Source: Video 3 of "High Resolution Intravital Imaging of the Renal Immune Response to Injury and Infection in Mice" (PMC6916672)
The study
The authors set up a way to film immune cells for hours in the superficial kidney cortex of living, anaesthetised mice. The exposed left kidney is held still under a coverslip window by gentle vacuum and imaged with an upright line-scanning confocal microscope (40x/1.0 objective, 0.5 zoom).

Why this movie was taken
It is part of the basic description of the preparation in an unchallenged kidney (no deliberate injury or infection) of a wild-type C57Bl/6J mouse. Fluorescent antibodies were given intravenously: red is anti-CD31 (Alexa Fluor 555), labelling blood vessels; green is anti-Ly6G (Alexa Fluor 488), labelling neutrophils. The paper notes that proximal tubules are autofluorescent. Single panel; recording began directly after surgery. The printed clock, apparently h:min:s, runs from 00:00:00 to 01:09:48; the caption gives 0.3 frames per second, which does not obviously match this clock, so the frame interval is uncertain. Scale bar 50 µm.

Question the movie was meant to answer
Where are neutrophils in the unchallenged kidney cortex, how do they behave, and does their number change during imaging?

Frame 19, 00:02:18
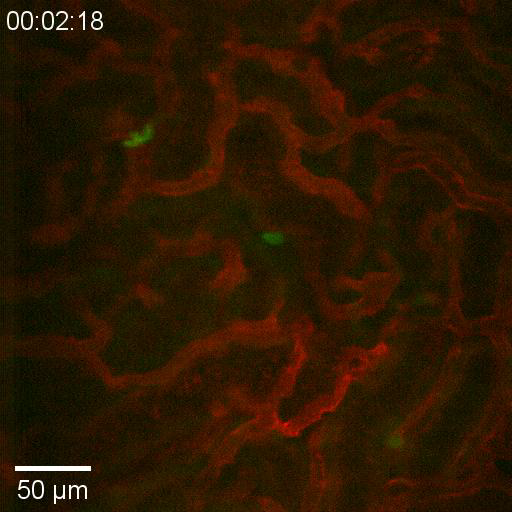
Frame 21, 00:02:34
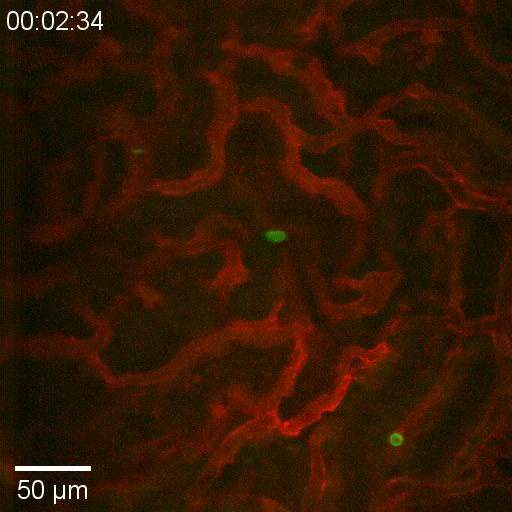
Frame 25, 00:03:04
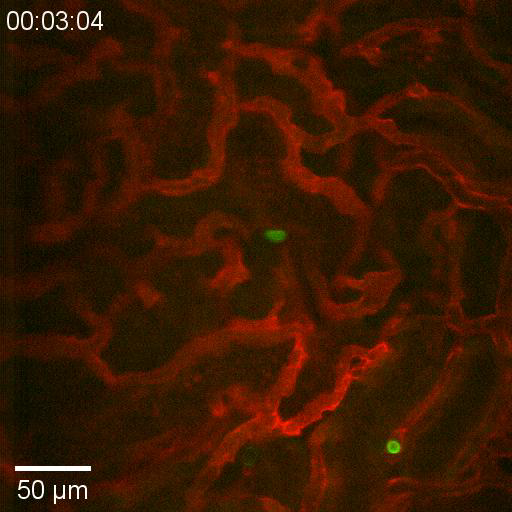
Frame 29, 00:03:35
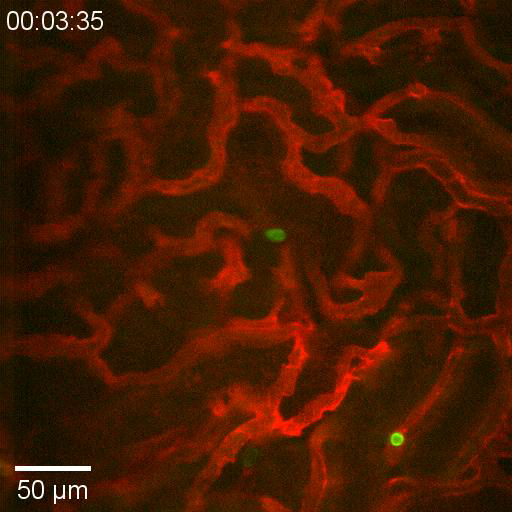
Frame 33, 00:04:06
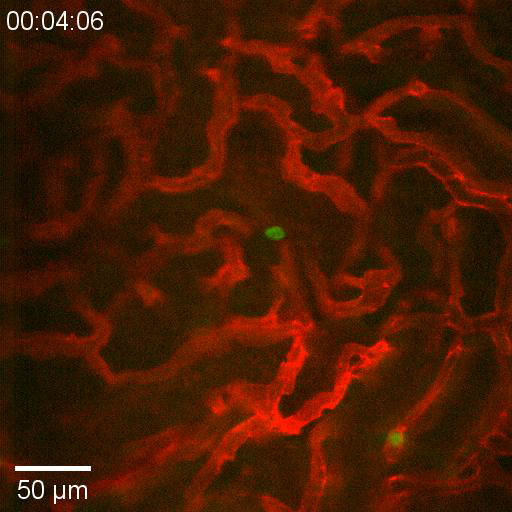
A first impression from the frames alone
A capillary segment becomes CD31-labelled only around the time its lodged neutrophil leaves, as if the cell had been plugging it. Seen: anti-CD31 outlines most capillaries by frames 15-25, but the segment at the elongated neutrophil stays faint and nearby label ends just short of the cell through frame 33. The cell leaves at about frame 44. By frames 45-55 a continuous vessel runs through the site. Inference: one neutrophil may have blocked plasma flow and so delayed antibody delivery, making slow labelling a readout of unperfused capillary. Slow depth drift or late labelling of a deeper vessel could look the same, and labelling had begun to bridge the gap near release. If real, a single resting neutrophil shuts a peritubular segment for minutes without injury.

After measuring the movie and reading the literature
One kidney capillary stains as its cell leaves
In one movie of an uninjured mouse kidney, a single capillary stretch stayed almost unstained for minutes and took up vessel dye mostly after the white blood cell lodged at it left, but it was already lagging before that cell appeared, so whether the cell blocked it is unproven.

This rests on one event, and the test that would settle its cause, a plasma tracer or red-cell record with z-stacks, does not exist for it. Two other movies opened could not supply a repeat.

The movie's first minutes catch anti-CD31 still washing in, so capillaries light up as antibody reaches them. Nearly the whole field labels together. One central arch does not. Of the 12 least labelled of 344 overlapping tiles in frames 33-39, nine lie on the arch and three touch its ends. Its contrast relative to the loop it joins is 0.14-0.19 in frames 29-39, 0.33 at 43, 0.60 at 49 and about 1.0 later.

A green cell appears at the arch in frame 16, begins to shift at about 37-40 and is gone at 44, while nearby tissue barely moves. From frames 40-43 to 48-52 the arch rises by a median 0.36 against 0.07 elsewhere; only 2 of 332 other tiles match it. The first reader's observation therefore stands. Focus explains little: the best-matching later frames show the arch at ratio 0.83-1.13 and none of 489 later frames falls below 0.33, although focus does swing the ratio.

The cause is another matter. Before any green cell was visible there, the arch had gained 0.08 (range -0.01 to 0.18) while the field gained 0.36; just 3 of 332 other tiles were as low, or 10 of 332 with a different baseline. So the lag began before this cell was seen. That counts against it as sole cause, though an earlier or out-of-plane plug remains possible and these frames are dim. Once the cell was present, one measure says labelling slowed further (0.01 against 0.61), another says it did not. Filling during loosening, before release, is not specific: 42 of 332 other tiles rose as much. The cell was narrower than the vessel later appeared.

I lean to a poorly perfused or narrowed segment that held a cell and then reopened (about 50%), over the cell as plug (about 30%). Missing label as missing flow is itself inferred.

The source paper does not report it in the parts read; its figure of this movie begins after labelling, and Figures 1, S1 and S2 do not show it. The nearest paper opened watched injured peritubular capillaries and saw crawling without blockade. What is new is one filmed coincidence of a known kind.

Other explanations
1. This cell was the plug (about 30%). FOR: selective filling after release; the cell begins to shift at 37-40 while nearby tissue does not; some measures show even slower labelling with the cell present. AGAINST: lag before frame 16 needs an earlier or out-of-plane plug; cell narrower than the later vessel; pre-release filling is not arch-specific (42 of 332 others as high).
2. Depth drift or a deeper vessel (about 12%). FOR: frame 13 is at another focus; limb G falls from about 115 to 90 over frames 34-44; focus later lowers the arch ratio to as little as 0.37. AGAINST: focus-matched later frames are 0.83-1.13, 0 of 489 later frames fall below 0.33, and the continuous loop labelled early.
3. Slow labelling coinciding with an unrelated departure (about 8%). AGAINST: same segment, close timing; but with one event coincidence cannot be excluded.
4. Gain or saturation: the step is at frames 56-57, after the event; ratios across it are approximate.
5. Cell identity: clone RB6-8C5 also binds Ly6C (established knowledge), so a monocyte is possible.

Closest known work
Nearest opened: PMC12128961 (keyword passages), intravital angiography of mouse peritubular capillaries in cisplatin injury. Same: perfusion and neutrophils watched together. Differs: neutrophils crawled, blockade was not evident, and the authors say obstruction may have been missed. Left as new: one filmed coincidence, without deliberate injury, of a peritubular segment labelling as its lodged cell leaves; not a demonstrated blockade.
Not opened: PMC6508667 (not in the open collection); PMC11710767, PMC11710454 and PMC10020508 (listings only), neutrophil capillary stalls in Alzheimer's model brain: same kind of event, other organ and disease. PMC11537984 (listing), pericyte constriction traps immune cells in brain capillaries: closest to my lead. PMC8947765 (listing), pericyte constriction in post-ischaemic kidney.

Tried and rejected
Corrected on review: I had given the pre-arrival arch rise as -0.01 to 0.09 from a truncated list; all arch tiles span -0.01 to 0.18, and 3 of 332 others are as low as the arch median. I had also said the arch rate did not drop when the cell arrived; two measures disagree. I had treated loosening as the start of filling; tile rises do not make that arch-specific (42 of 332).
Rejected: depth as the main cause; gain step. Weak: lower-right cell as counterexample, its limb labels normally but the cell sits at the limb's visible end. Flow direction along the arch: too noisy. Red-cell shadows: not resolvable at about 8 s per frame (inference).

